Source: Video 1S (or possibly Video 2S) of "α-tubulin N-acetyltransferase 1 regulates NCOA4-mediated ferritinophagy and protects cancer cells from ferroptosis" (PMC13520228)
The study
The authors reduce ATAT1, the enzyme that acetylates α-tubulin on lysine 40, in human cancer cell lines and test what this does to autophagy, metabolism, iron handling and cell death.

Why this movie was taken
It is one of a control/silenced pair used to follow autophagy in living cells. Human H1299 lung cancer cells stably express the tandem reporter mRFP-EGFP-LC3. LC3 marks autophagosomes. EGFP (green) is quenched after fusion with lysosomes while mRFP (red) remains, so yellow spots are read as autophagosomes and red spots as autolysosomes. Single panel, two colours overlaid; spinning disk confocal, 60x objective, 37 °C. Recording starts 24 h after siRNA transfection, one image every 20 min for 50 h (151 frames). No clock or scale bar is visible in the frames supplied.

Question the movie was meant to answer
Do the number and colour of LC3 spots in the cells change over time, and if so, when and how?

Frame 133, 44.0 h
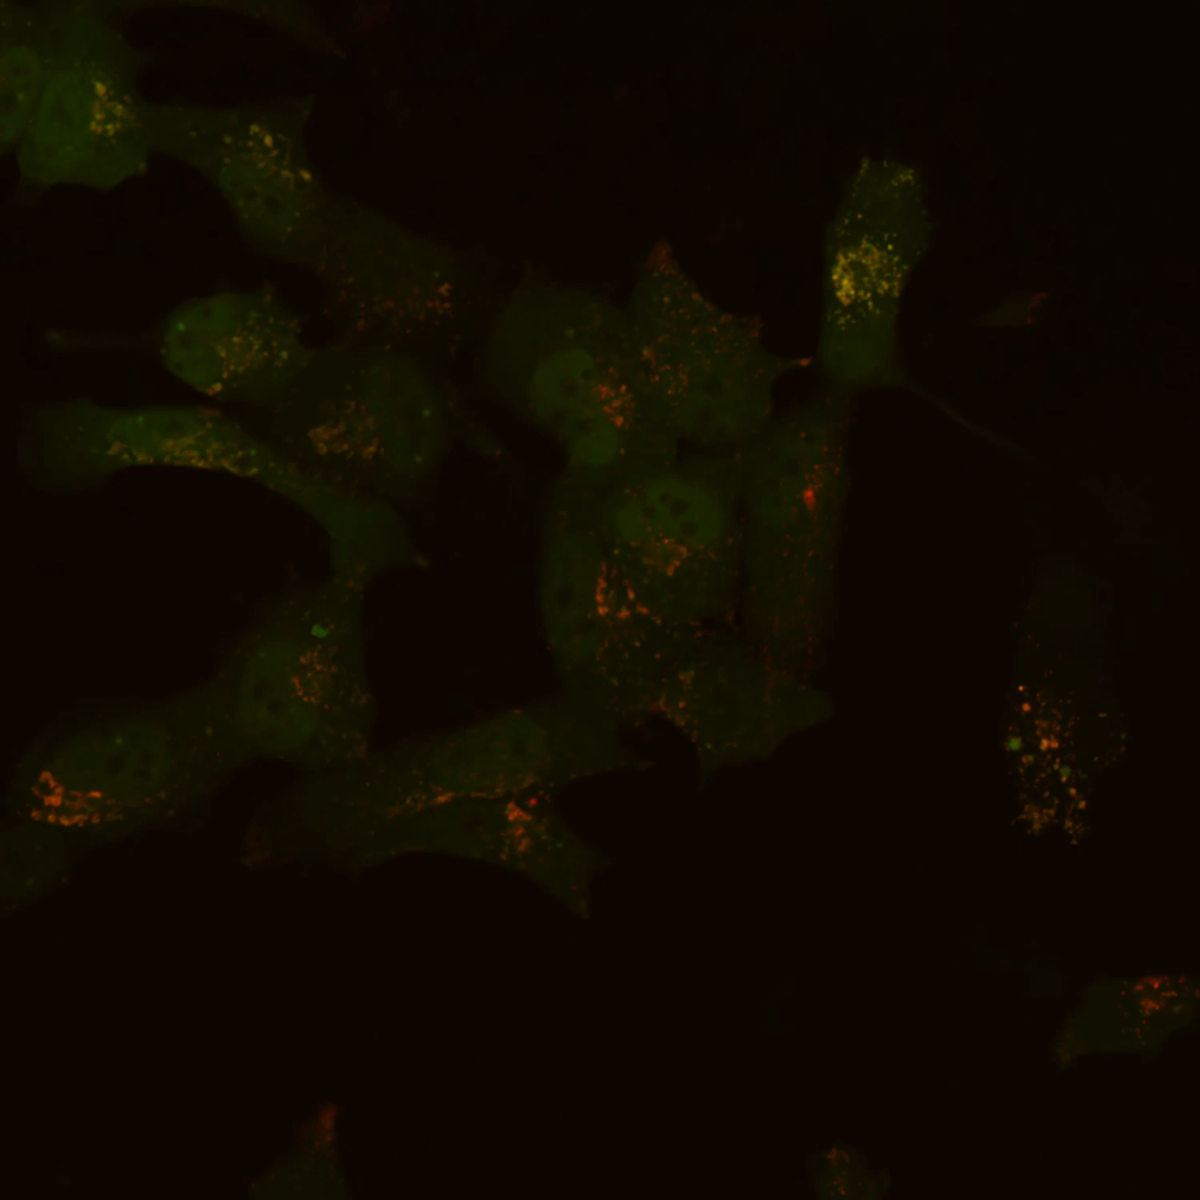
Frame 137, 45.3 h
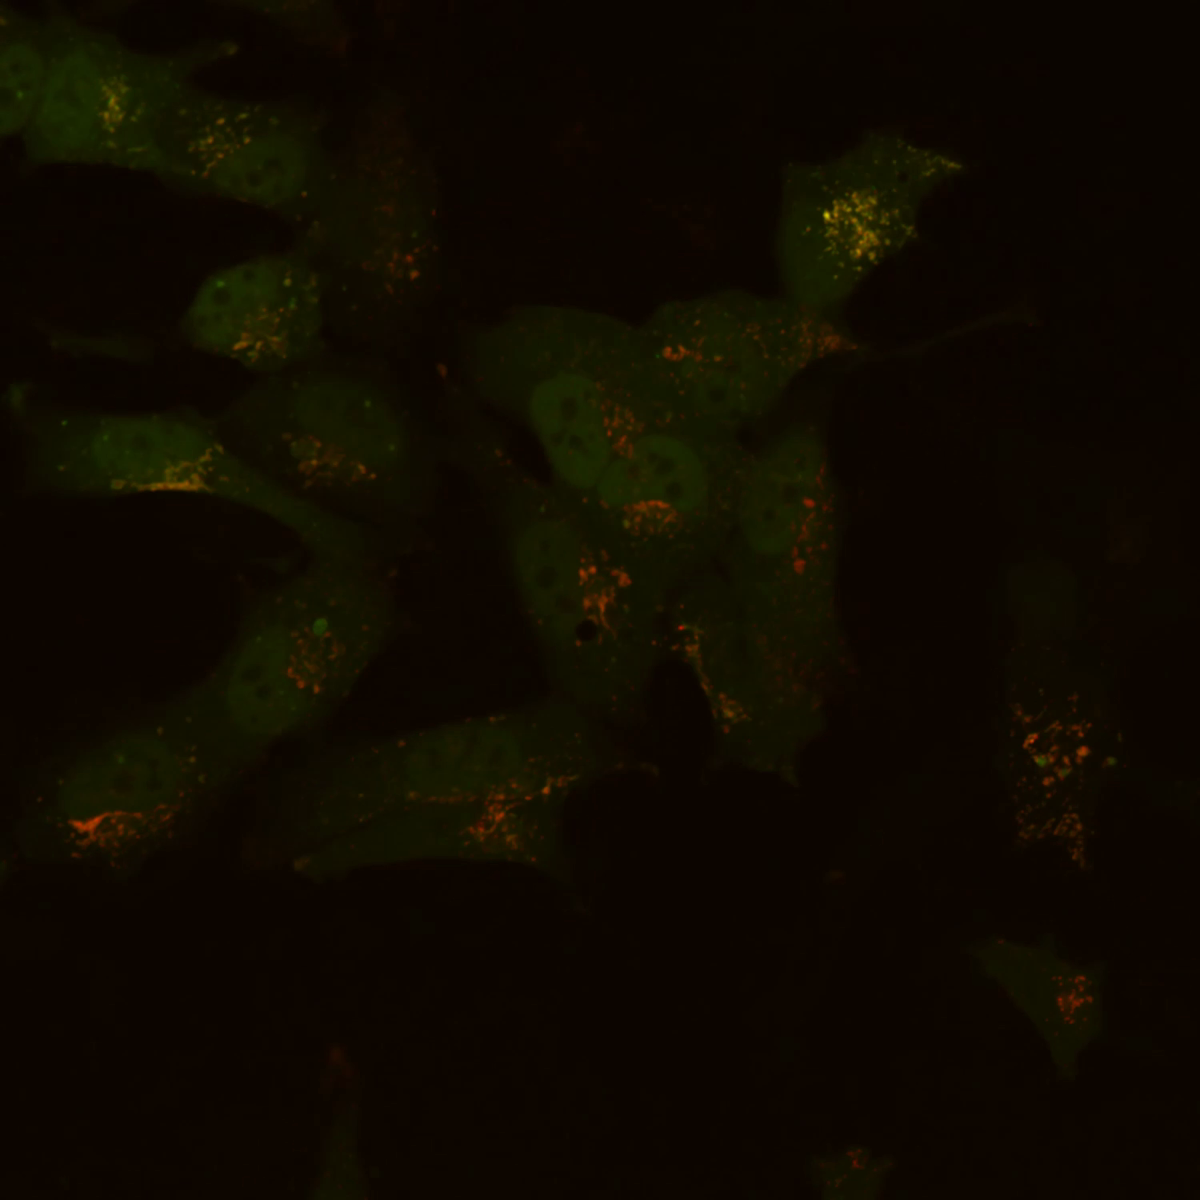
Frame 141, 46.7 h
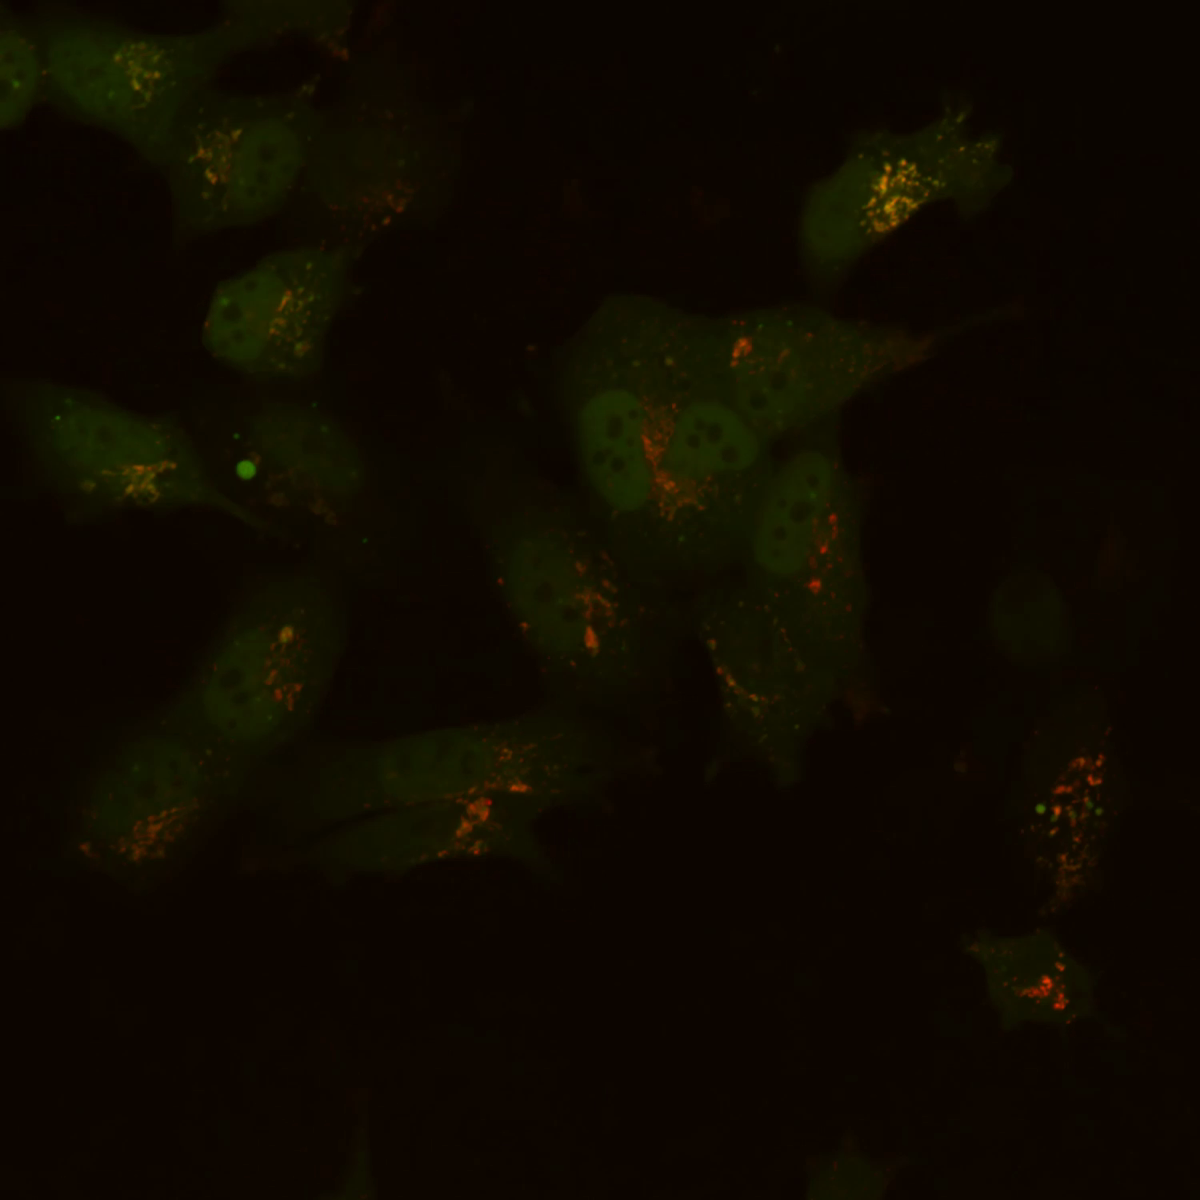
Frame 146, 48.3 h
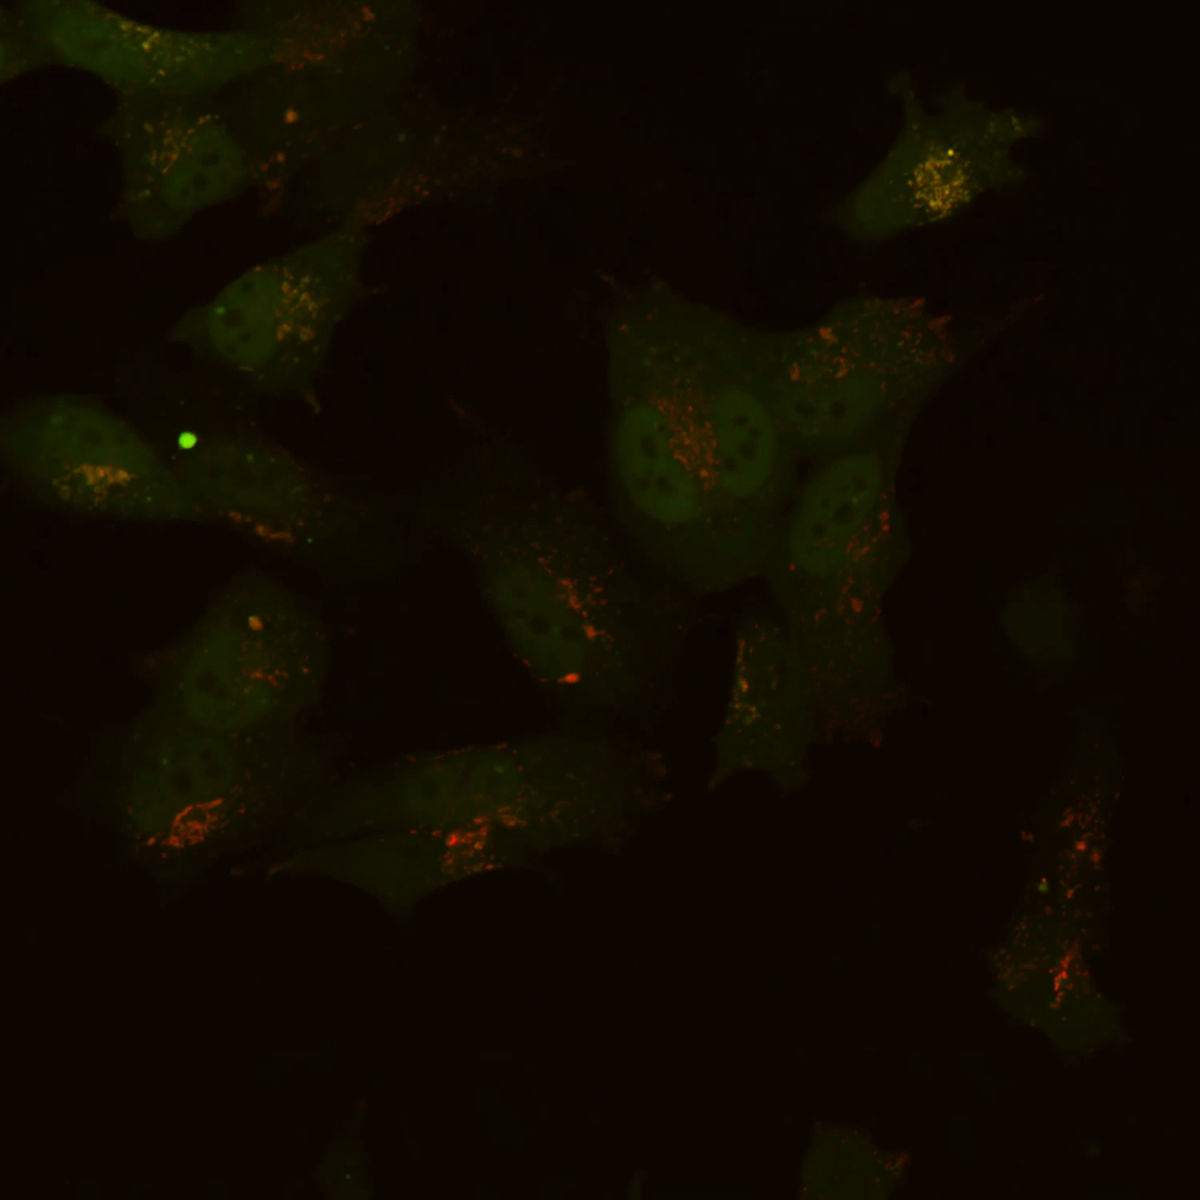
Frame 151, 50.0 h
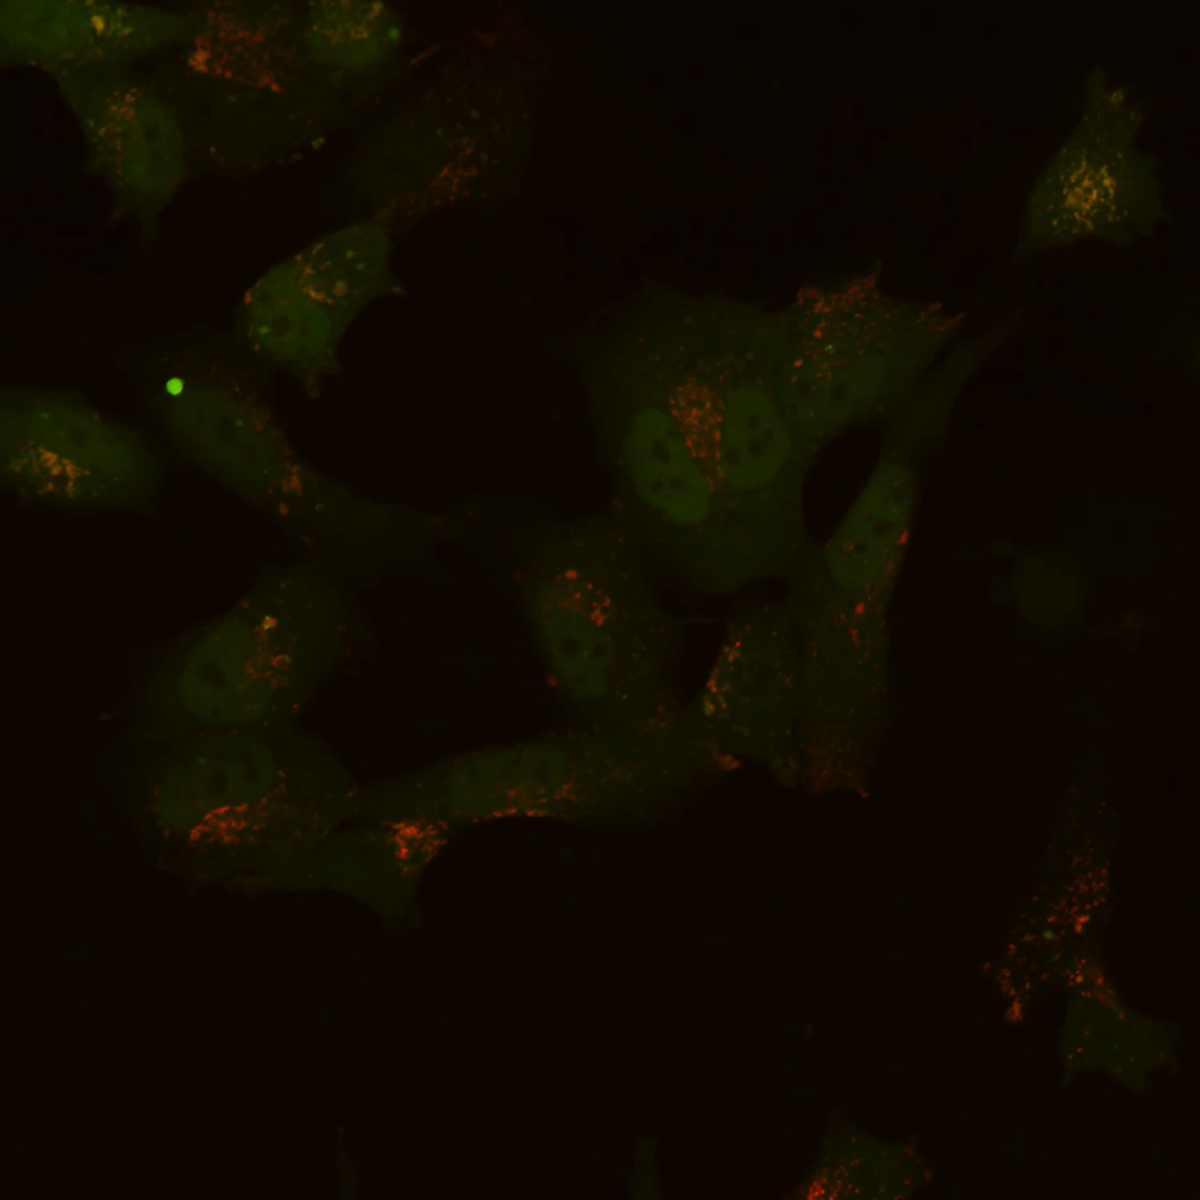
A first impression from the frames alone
A smooth sphere shrinks and brightens with EGFP and mRFP in step. Seen: a pale sphere appears at 45.7 h, becomes smaller and about twice as bright in EGFP between 46.7 and 48.3 h, with mRFP rising at the ratio of the soluble haze, and stays with the dim cell to 50 h as the neighbour leaves. Inference: because its fluorophore ratio resembles cytosol, it may be a packet of cytoplasm, shed by the brighter neighbour or engulfed from a cell fragment, that is losing water, rather than an autophagosome. A condensing LC3 aggregate is the main alternative; focus may add to the brightening.

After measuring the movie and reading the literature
A dull red LC3 patch becomes bright sphere
In two of five bright bodies whose first appearance was checked, one in each movie, a dull reddish patch of the autophagy marker LC3 beside the nucleus was replaced within 20 to 40 minutes by one smooth, non-acidic ball; what the ball is made of was not tested.

The tests that would settle this, p62 and membrane labels, photobleaching and z-stacks, cannot be run on these files. What follows is therefore position, shape and colour over time.

Late in the main movie one smooth sphere appears in or on a dim cell and brightens. The first reader saw this correctly: from frame 141 to 146 EGFP rises 2.3-fold (96 to 219 over background) while diameter falls from 18.1 to 15.9 px, and mRFP rises too. The mRFP:EGFP ratio, 0.37-0.50, is close to the soluble haze, 0.50-0.52.

A packet of cytoplasm losing water is not supported. A cytosol-like ratio says only that the body is not acidic, since any unquenched tandem LC3 gives it. Measured content is not constant: summed EGFP climbs from 26.5k to 46.0k, then falls to 37.8k by frame 151. Focus plays a part. Frames 140 and 143 match in sharpness and differ 1.5-fold in brightness, but most of that step came between 142 and 143 as the edge sharpened, so true gain is likely rather than proved. No bud from the bright neighbour is visible.

The surroundings are more telling. For nearly three hours before, a round reddish LC3 patch sits in the dim cell's own juxtanuclear cluster. Its ratio is 1.6-2.5, drops to 1.23 in frame 137 through loss of red, and is 0.47 when the sphere appears in 138. In one cell of the paired movie a reddish patch (1.4-2.1) turns to 0.92, is an irregular green mass in 148 and a sphere in 149. That makes two of five bright neutral bodies whose onset was checked; one was unclear and two arose with no visible patch. A patch is therefore not required. A nearby sphere in that movie moved from 1.6 to 2.6, so acidification would have been detected.

The best-supported reading, at about even odds, is a neutral LC3-rich protein body, perhaps of the p62 type. Published p62 bodies are spherical, fuse and recruit LC3. A lysosome losing acidity and filling with LC3 is the chief rival. Another body in the main movie dimmed and shrank, so brightening is not general.

The source paper's text and legends report raised p62 but no such bodies; its figure images could not be opened. Nearest known work is on p62 droplets; only the red-to-neutral change, in two cells, was not found in print. One case per movie says nothing about an effect of ATAT1. Such bodies might be counted as EGFP spots (inference).

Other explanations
1. Damaged or de-acidified lysosome, or LC3-coated compartment, filling with LC3 (about 20%). For: red-rich precursor, red falls first in frame 137, ratio then neutral; ringed vacuoles exist in MOESM9; lysosome damage conjugates LC3 to lysosomes (PMC10561555, abstract only). Against: solid, not a rim; mRFP rises later, so loss of acidity alone is not enough. No membrane label, so not excluded.
2. Packet of cytoplasm losing water, from the neighbour or an engulfed fragment (first reader; about 12%). For: smooth, cytosol-like ratio, D falls 21.6 to 15.9. Against: any unacidified tandem LC3 gives that ratio; the patch lies in the dim cell's own cluster; no bud seen in frames 122-137 at 20-min sampling; measured content rises, though focus weakens this last point.
3. Sphere drifting into focus (about 8% as the whole cause; certain as part). For: edge sharpening, the 142-143 step. Against: 140 against 143 at equal edge width; shape change in MOESM9.
4. Chance overlap of patch and an independent sphere (about 8%). For: two bodies arise without a patch, and patch centres were placed by hand. Against: the same order in two cells.
5. Display, gain or splice artefact: about 2%; frame-wide EGFP 99.9th percentile fell from 67 to 55 while the sphere rose.

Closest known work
Nearest, opened at passages: PMC5939046: p62 droplets are spherical, fuse, recover after bleaching; LC3 is recruited. Same: round LC3-positive body. Differs: p62-GFP in Atg12-null cells, p62 identified, no reddish tandem-LC3 precursor.
PMC7782522 (opened at passages): spherical mobile p62 gels; an LC3-binding probe also induces p62 structures. Same: shape, mobility. Differs: composition shown, no acid-weighted precursor.
PMC13270050 (opened at passages): phosphorylation turns large fluid p62 bodies into smaller gel-like ones. Same: compaction theme. Differs: populations, not one body brightening.
PMC10552648, PMC10350833 (opened at passages): background on p62 droplets and p62 bodies.
PMC11581207 (opened at passages): LC3 orthologue enriched inside a corpse phagolysosome in C. elegans. Same: LC3 filling a body. Differs: corpse, embryo, weak enrichment.
PMC10561555 (abstract only): LC3 on damaged lysosomes. PMC9174056 (abstract only): de-acidified autolysosomes in neurons with the same probe.
Left as new: only the change from a red-weighted patch to a neutral sphere, seen in two cells.

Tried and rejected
Water loss at constant content: peak x D^3 rises 1.55-fold from 141 to 146, but focus prevents a firm exclusion. Shedding from the bright neighbour: no bud or link seen in frames 122-137. Focus as sole cause: frames 140 against 143; a second focus proxy from neighbouring puncta was too noisy to decide, with a low in 141 and a recovery by 143 that fits a focus change there. Saturation: peak 246 of 255. The automatic census also picked up dying cells and dense LC3 clusters in MOESM9, so it gives no rates and no comparison of conditions. The bright spot in the main movie's bottom cell from frame 2 is left out of the five because its onset was not examined. The yellow sphere in MOESM9 (frames 107-132, R/G 1.5-2.6 from 114) has a different fate and serves only as an acidifying contrast; it shares the region with the reddish patch, so a link is not excluded.

